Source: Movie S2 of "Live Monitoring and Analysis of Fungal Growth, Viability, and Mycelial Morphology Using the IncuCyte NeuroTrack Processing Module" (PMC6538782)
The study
The authors take NeuroTrack (NT), image-analysis software made to trace neurites in the IncuCyte time-lapse microscope, and test its use for measuring hyphal length and branch points in pathogenic fungi.

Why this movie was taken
It is part of the coculture tests with host immune cells. Spores of GFP-expressing Aspergillus fumigatus strain Af 293 (1,000 per well of a 96-well plate) were cultured with peripheral blood mononuclear cells (PBMCs) from a healthy adult donor, in RPMI 1640 plus 10% FCS at 37°C. Left column: PBMC-to-spore ratio 1:1; right column: 10:1. Top row: phase contrast (grey) with GFP fluorescence (green, the fungus). Bottom row: the same images with the NT mask in yellow; the mask is drawn by the software from the green channel and is not a fluorescent signal. Images were taken hourly with a 10× objective; the caption states 20 h in total, and the printed clock runs from 0:00 to 18:00 in the frames available. No fungus-only panel and no scale bar are shown.

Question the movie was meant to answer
How do fungal growth and branching proceed at the two PBMC ratios, and how well does the yellow mask follow the fungus when immune cells are present?

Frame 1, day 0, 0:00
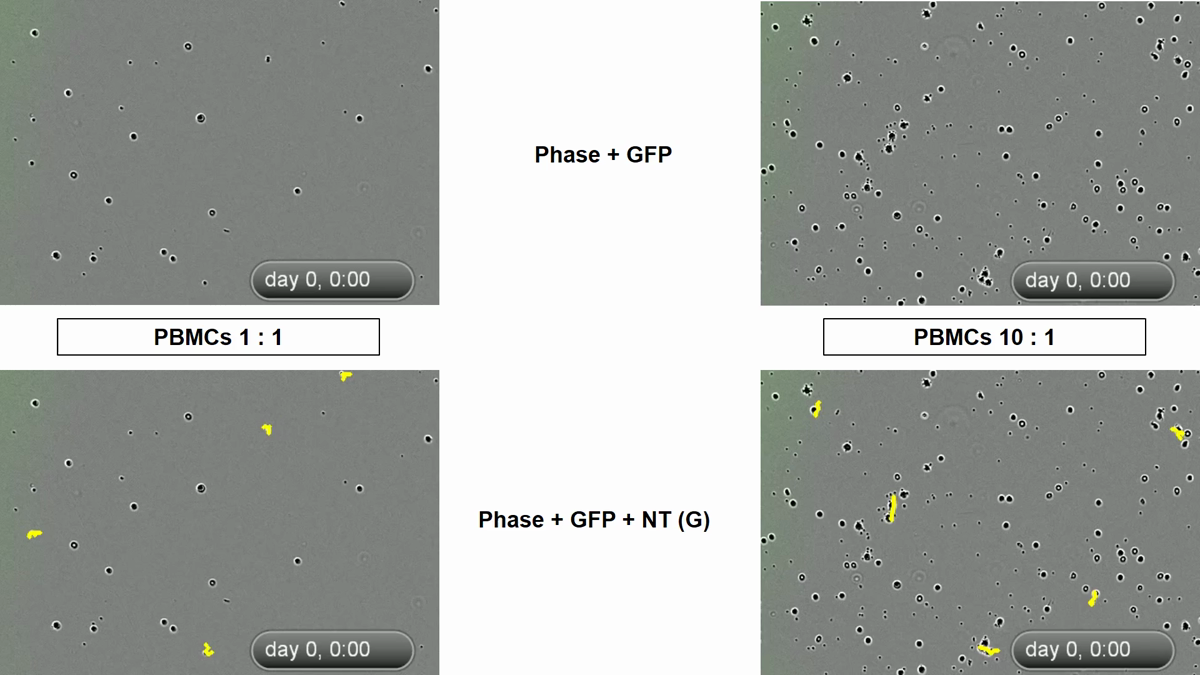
Two populations share each well: *Aspergillus fumigatus* conidia and human PBMCs, mainly lymphocytes and monocytes with few neutrophils. In nutrient medium at 37°C, a dormant conidium normally takes up water, swells over several hours, then polarizes and sends out a germ tube. This extends at its tip into a hypha and later branches. Monocytes can engulf conidia and slow germination, but a long hypha is too large to swallow and must be attacked from outside. Raising the PBMC ratio from 1:1 to 10:1 probes whether more immune cells delay or limit this growth, though without a fungus-only panel neither ratio can be compared with unhindered growth.

At time zero the fungus has not germinated: no germ tube or hypha is visible in either well. The larger round, haloed bodies are probably PBMCs, far more numerous at 10:1 and already clumped in places. At 1:1, most of the few mask patches sit on a single compact dot much smaller than a PBMC, probably a conidium whose GFP is too faint to see here; other small dots could be platelets or debris. Each patch is longer than the body it covers, so its length and forks are not growth. At 10:1 several patches lie on cell clusters instead, and these set a false baseline for fungal length. The diffuse haze along one edge of each field is background.

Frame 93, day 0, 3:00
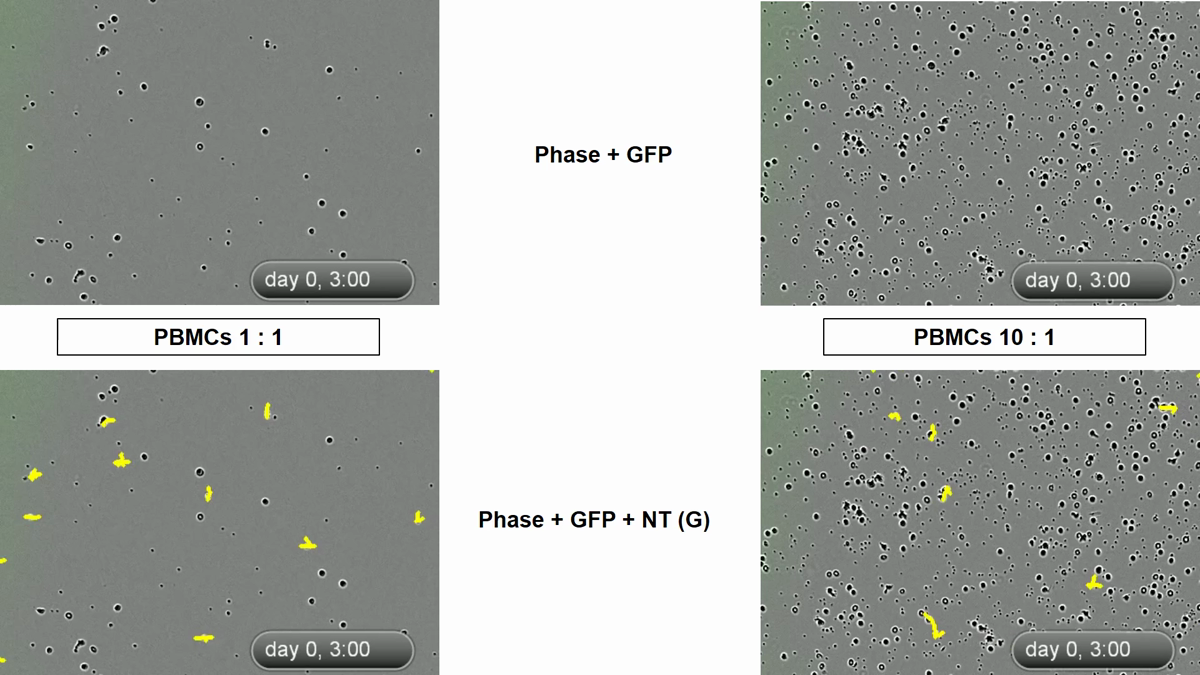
Cells and spores are still arriving on the well floor, and germination has not begun. At 10:1 the PBMCs in view roughly double in three hours, far too fast for division: resting blood lymphocytes and monocytes do not multiply that quickly. Sedimentation into the focal plane explains it best. The smallest dots also multiply several-fold at 10:1 but stay sparse at 1:1; since both wells received the same spore dose, most there are probably platelets or debris carried with the PBMCs.

At 1:1 the mask patches increase from about four to ten, partly because more conidia land: several compact dots come to rest on floor that was bare at one or two hours, and each gains a patch. Dots already in place at the start keep their positions, and most have enlarged a little while the smallest dots have not, which fits conidia beginning to take up water and swell. In other cultures the first *A. fumigatus* conidia start swelling after about an hour, and very unevenly [PMC7825634]. No germ tube shows at either ratio, so mask length and forks still represent no hyphae. At 10:1 one patch has also stayed in place since the start, while others come and go near cells.

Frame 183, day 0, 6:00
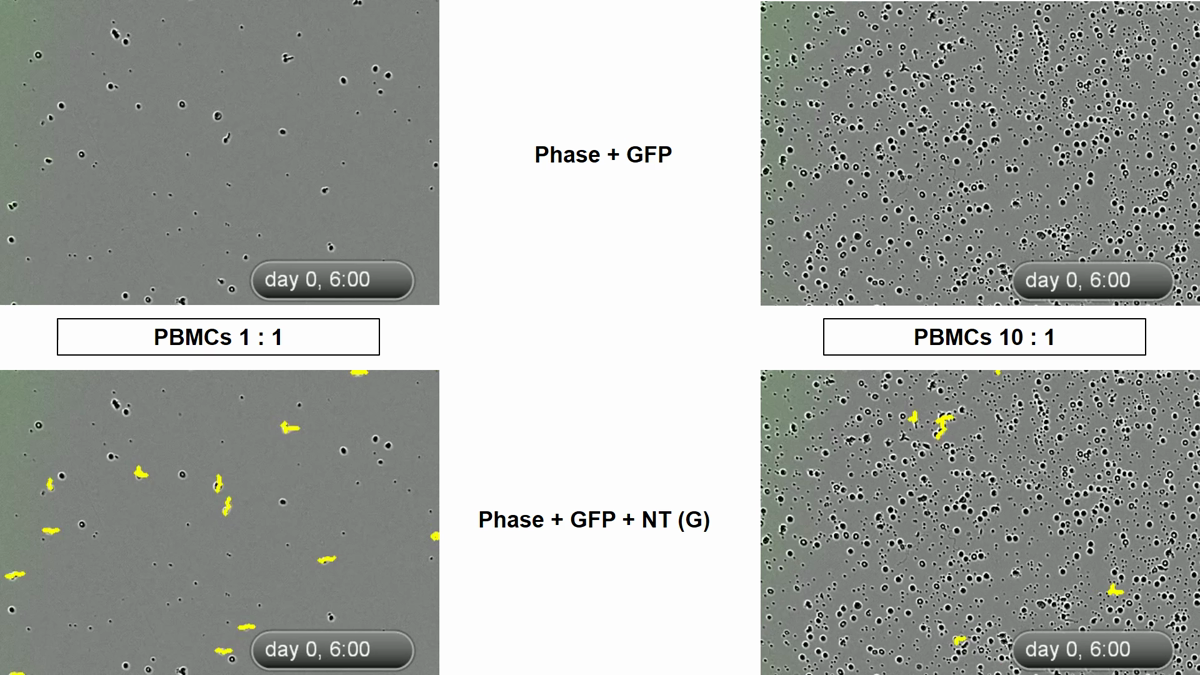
Germination begins in this interval, at both ratios. At 1:1 the conidia swell further while the smallest dots keep their size, and then some polarize: one near the middle bulges at five hours and carries a short germ tube at six, as does one member of a touching pair of conidia, and two others show stubs. At 10:1, one of about three persistent spots also bears a short germ tube by six hours. The same strain in RPMI with 10% FCS and dendritic cells likewise showed no germ tubes at three hours and a few at six [PMC3021540]. About ten mask patches at 1:1 keep their mutual spacing, beyond a shared stage shift, confirming most as conidia. Masked length barely reports germination, because the patches were already longer than the spores.

A PBMC lies against one 1:1 conidium at five hours and has gone by six, when that spore is putting out its first stub. This contact did not end in visible uptake and did not block polarization.

At 10:1 the PBMCs in view have more than tripled since the start. A rise this prolonged may include cells drifting sideways into the field as well as settling. Fewer stable spots there do not establish spore killing: uneven settling, crowding, or GFP dimming after uptake could explain them.

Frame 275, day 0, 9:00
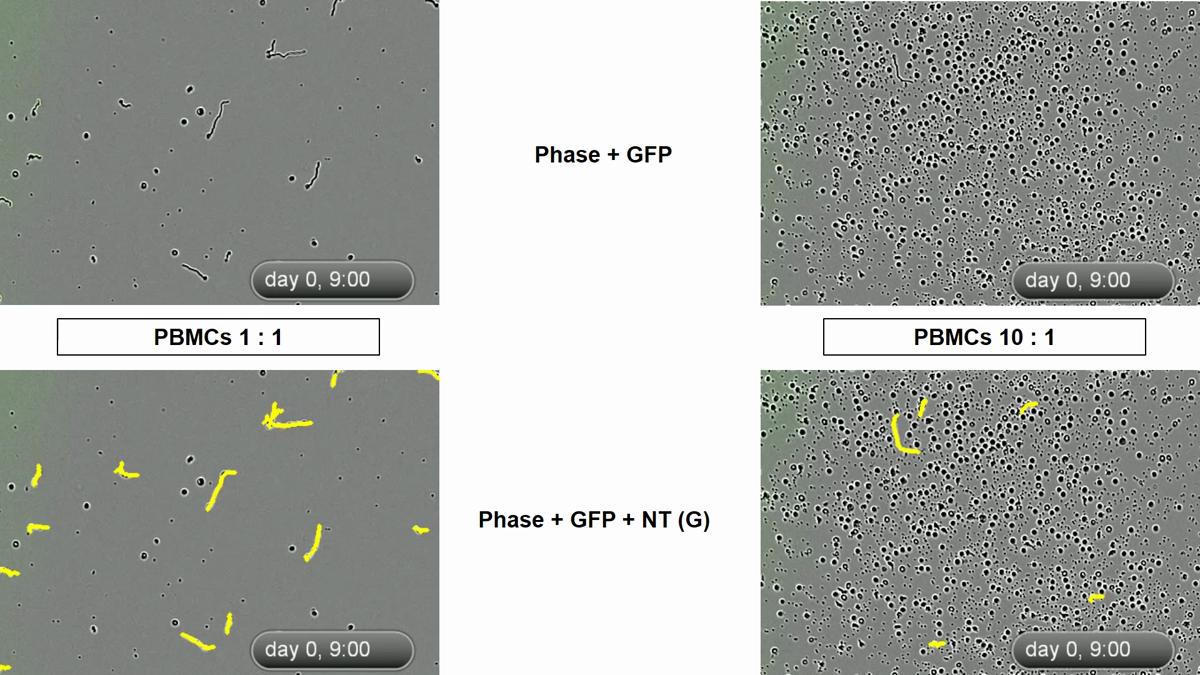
Germination spreads through the 1:1 spores, and the first germ tubes become hyphae. By seven hours nearly all the conidia there bear a germ tube, and several have lengthened into young hyphae by nine; a few, including one near the field's edge, are still stubs. All arise where the stable mask patches sat. Sustained elongation probably reflects vesicles and wall-building enzymes being delivered to the tip. Such staggering is usual in this species even without immune cells [PMC7825634]. The two diverging filaments at one origin come from the touching pair of conidia: one germinated by six hours and its partner by seven. The spore that a PBMC had touched at five hours keeps extending, so that contact did not block outgrowth.

At 10:1, the spore that germinated by six hours has produced a hypha about as long as the longer ones at 1:1, so ten times more PBMCs did not delay every spore. Two other persistent spots remain short, which fits delayed germination, but the sample is tiny and still-accumulating PBMCs, now about five times the starting number, obscure the view. The mask now follows true hyphae well at 1:1; at 10:1 brief patches near cells still add uncertain length.

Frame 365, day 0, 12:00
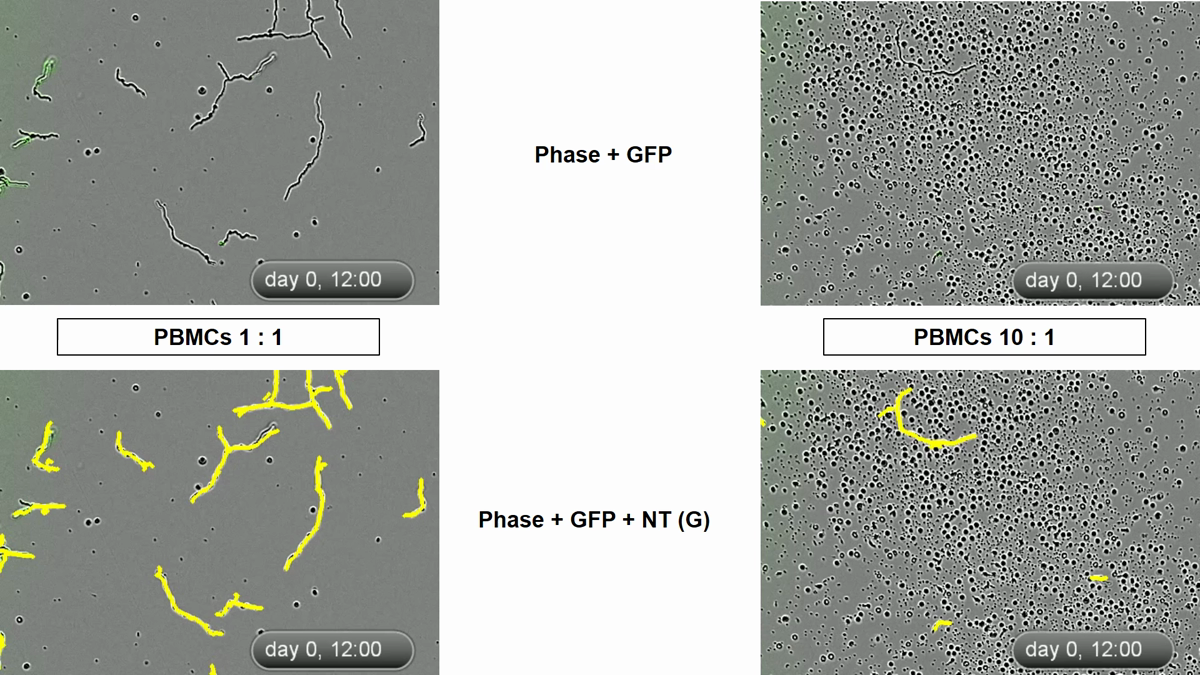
At 1:1 the fungus has shifted from germination to rapid extension and branching. By ten to eleven hours the central conidium and that of the well-isolated hypha have each sent out a second germ tube opposite the first, so these fungi now advance from both ends; the isolated hypha more than triples in masked length, gaining more each hour. This probably reflects a growing mycelium feeding more cytoplasm and secretory vesicles to its tips. The central hypha also puts out a side stub by eleven hours that becomes a clear arm by twelve; it arises well along the filament from the spore, so it is a true lateral branch. The paired fungus above it now carries several filaments, though overlap with neighbours could add to these. PBMCs lie beside some hyphae without clustering or stopping them.

At 10:1, the main hypha nearly triples in masked length despite the dense PBMCs. The lower-left spore has now germinated: GFP appears there and a short germ tube is visible beside it by eleven hours, some five hours after the first. The lower-right patch shows no sustained elongation. Restraint by monocytes is plausible, but slow spores would look similar.

The mask follows the main axes well but misses one distal fork and an arm at 1:1. Short spurs, and a side arm at 10:1 that vanishes within an hour, make branch counts less reliable than length.

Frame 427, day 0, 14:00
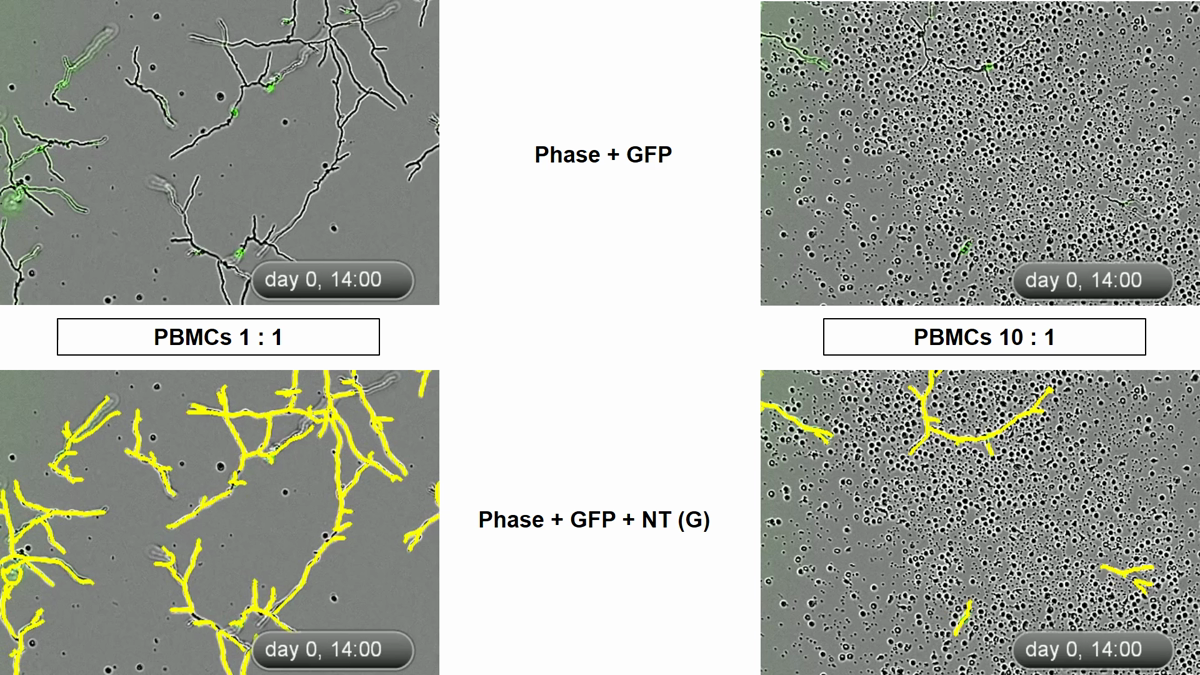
At 1:1, the fungus is turning from separate hyphae into a branching network. The formerly isolated hypha roughly doubles in length over two hours, extending at both ends. A short side spur on it at thirteen hours is a long arm by fourteen, so some spurs I distrusted were nascent branches. Its ends and this arm now cross or meet neighbouring fungi, but fusion cannot be distinguished from overlap. A PBMC comes to rest against this hypha beside its spore, and branching continues around it. Several ends look pale and blurred, probably because they are growing up out of the focal plane. GFP becomes bright at points where hyphae leave that plane, perhaps because a rising filament is seen end-on.

At 10:1, the main hypha keeps lengthening and another grows in from the field's edge. The lower-right spot now elongates too, with visible GFP and two arms, and the lower-left fungus brightens, so these spores were delayed rather than killed. PBMCs are no more than slightly denser beside the hyphae than farther away, so they are not massing on them, though crowding hides individual contacts.

The mask captures most of the network but cuts short some blurred tips, and loops around a bright GFP body at 1:1, adding false length. Crossings can also count as branch points.

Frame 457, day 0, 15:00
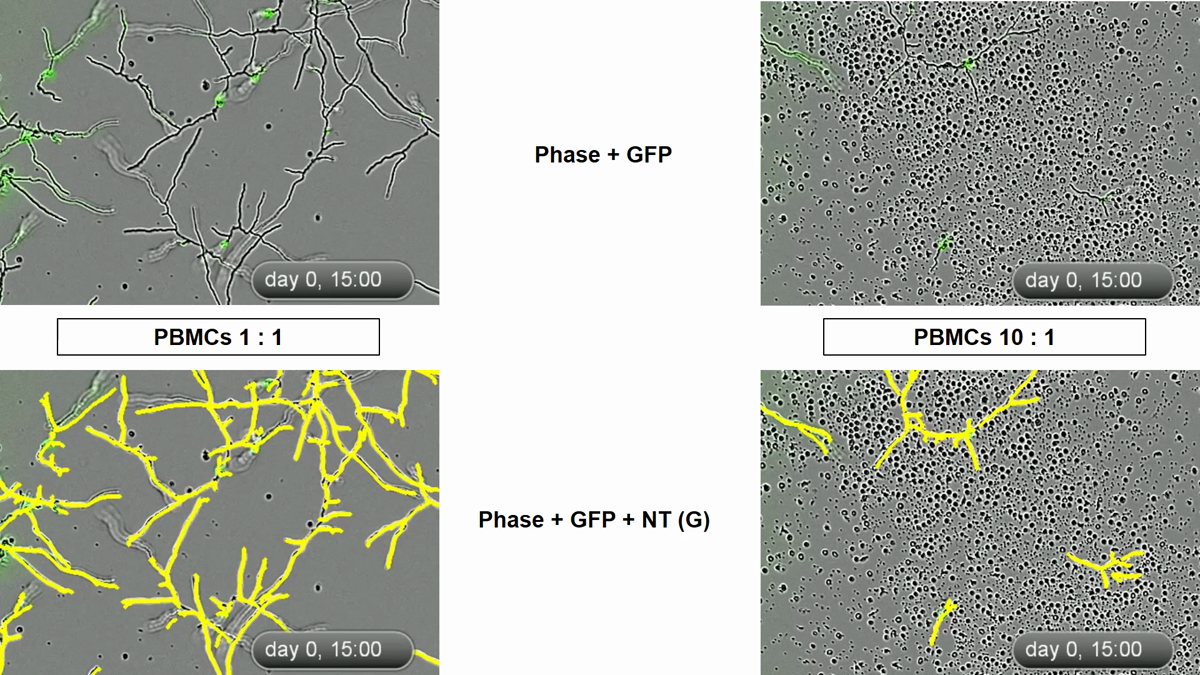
At 1:1, lateral branching now adds as much to the mycelium as extension of the leading tips. Several spurs along the long central hypha have lengthened into side arms within an hour, and the lower origin bears several roughly parallel arms. In *Aspergillus*, side branches typically arise behind the tip, where a new polarity site recruits secretory vesicles; each adds another growing end. Hyphae that met their neighbours an hour ago have grown on around the meeting points, though fusion remains unproven. More ends are broad and blurred, consistent with growth out of the focal plane.

At 10:1, the main hypha's arms lengthen and a spur at its GFP-bright node becomes a clear downward branch. That node lies well along the hypha from its spore, so it is a branching site rather than the origin. Both lower fungi extend their leading arm by at least half within the hour, the lower-right one with several arms and the lower-left with one. Dense PBMCs have not stopped branching, but these fungi still cover far less area.

The mask increasingly misses defocused hyphae, so it underestimates length at 1:1. Its earlier false loop there is gone, but a small one appears on the main hypha at 10:1.

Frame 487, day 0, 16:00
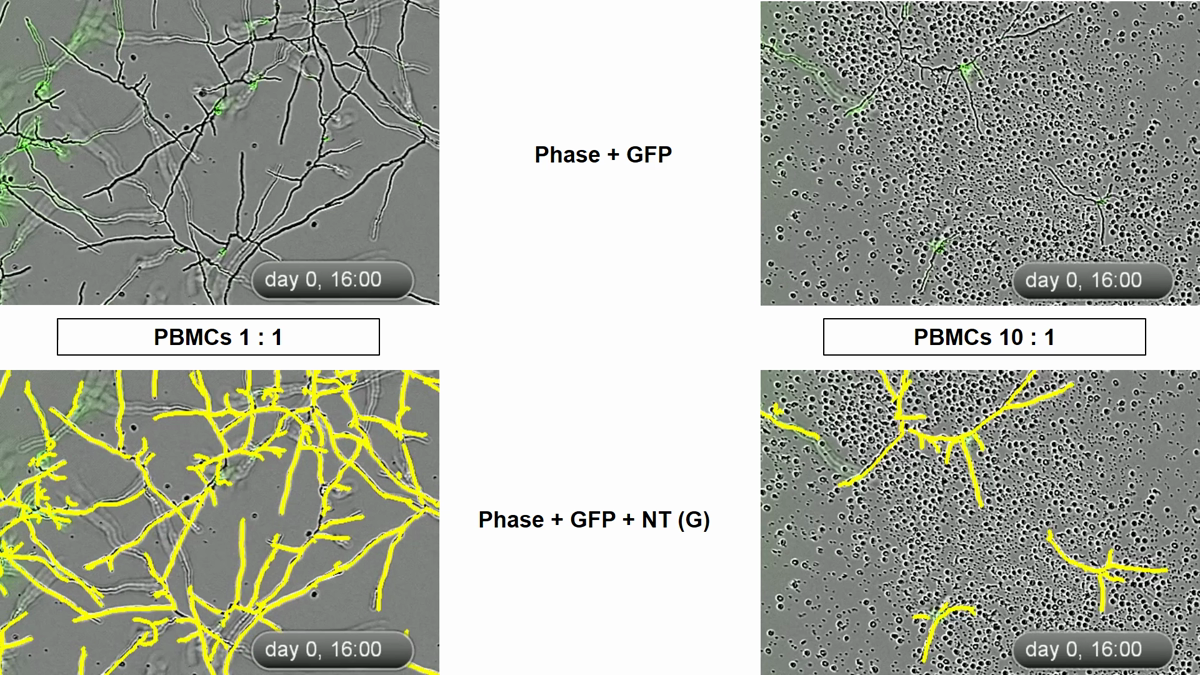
At 1:1, the mycelium is filling the gaps between colonies. A hypha from the fungus at the left edge crosses open ground to the neighbouring central network, and several parallel arms rising from the lower origin lengthen markedly. Around the GFP-bright left-hand origins, many short spurs appear; some are probably new branches, but crowded GFP could also make the mask over-fork. Broad, blurred hyphae have multiplied, consistent with growth into depth, and many go untraced.

At 10:1, extension is accelerating. The main hypha's downward branch nearly doubles and adds more than it did in the previous hour, its outer arms advance, the lower-left arm lengthens by about half, and the lower-right fungus extends arms in three directions. These hyphae pass among dense PBMCs without visible arrest, so later germination probably explains much of their smaller cover, although slowed growth is not excluded. The edge hypha's pale, GFP-bearing end now meets the tip of the main hypha's left arm, which carries bright GFP of its own. The edge hypha's mask shortens: a tracing loss, not fungal retreat.

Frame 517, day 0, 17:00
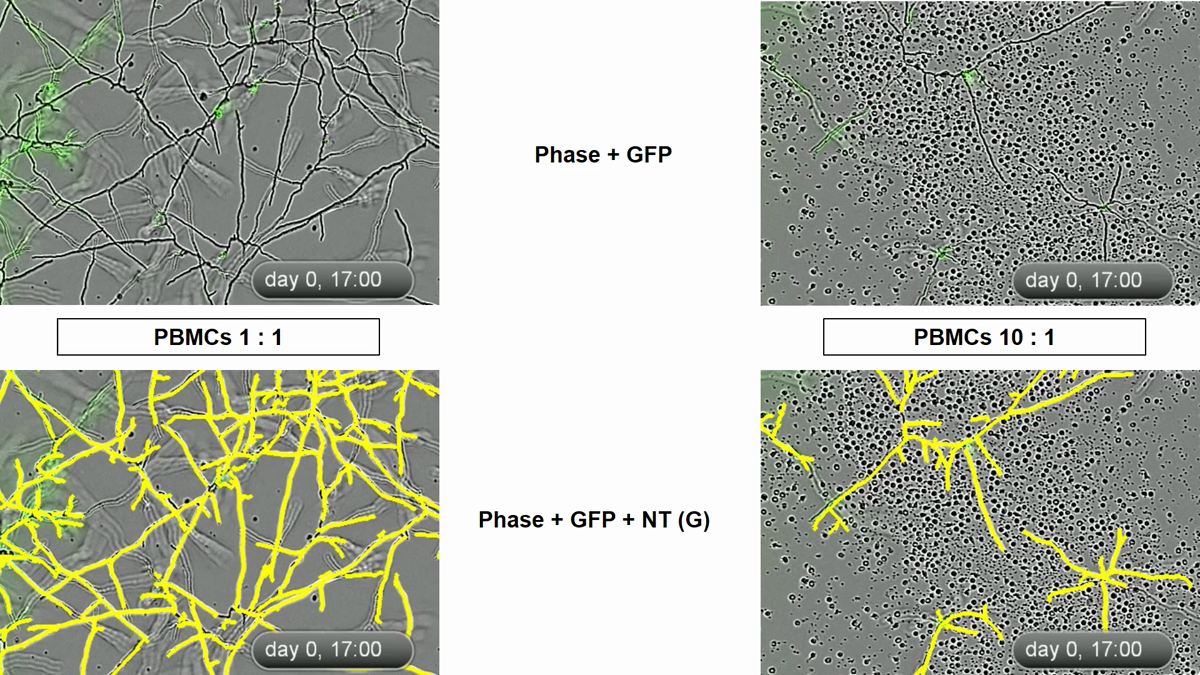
At 1:1, separate colonies are knitting into one mesh, as long-lived tips cross the last open ground. The upright arm from the lower origin draws level with the GFP-bright central body and passes beside it, and a hypha descending from the upper network runs down among the lower arms. Whether such neighbours fuse or only cross is still unresolved. These focused tips advance at least as fast as in the previous hour, about five PBMC diameters, so nutrients are probably not yet limiting. The left-edge hypha that crossed to the central network has turned pale and lost much of its mask: it is still there, probably out of focus, so masked length increasingly lags behind the mycelium.

At 10:1, the main hypha's downward branch lengthens by more than half, toward the lower-right fungus, at about the same hourly rate as those 1:1 tips. The lower-right fungus now radiates arms in several directions, including a spur that became a clear upward arm. The lower-left fungus sends its main arm to the edge of the field and a pale, defocused arm to one side, so its small mask understates its growth. PBMCs do not visibly stop these tips. Where the main hypha's left arm meets the edge hypha, the mask forks, probably counting a crossing as branching.

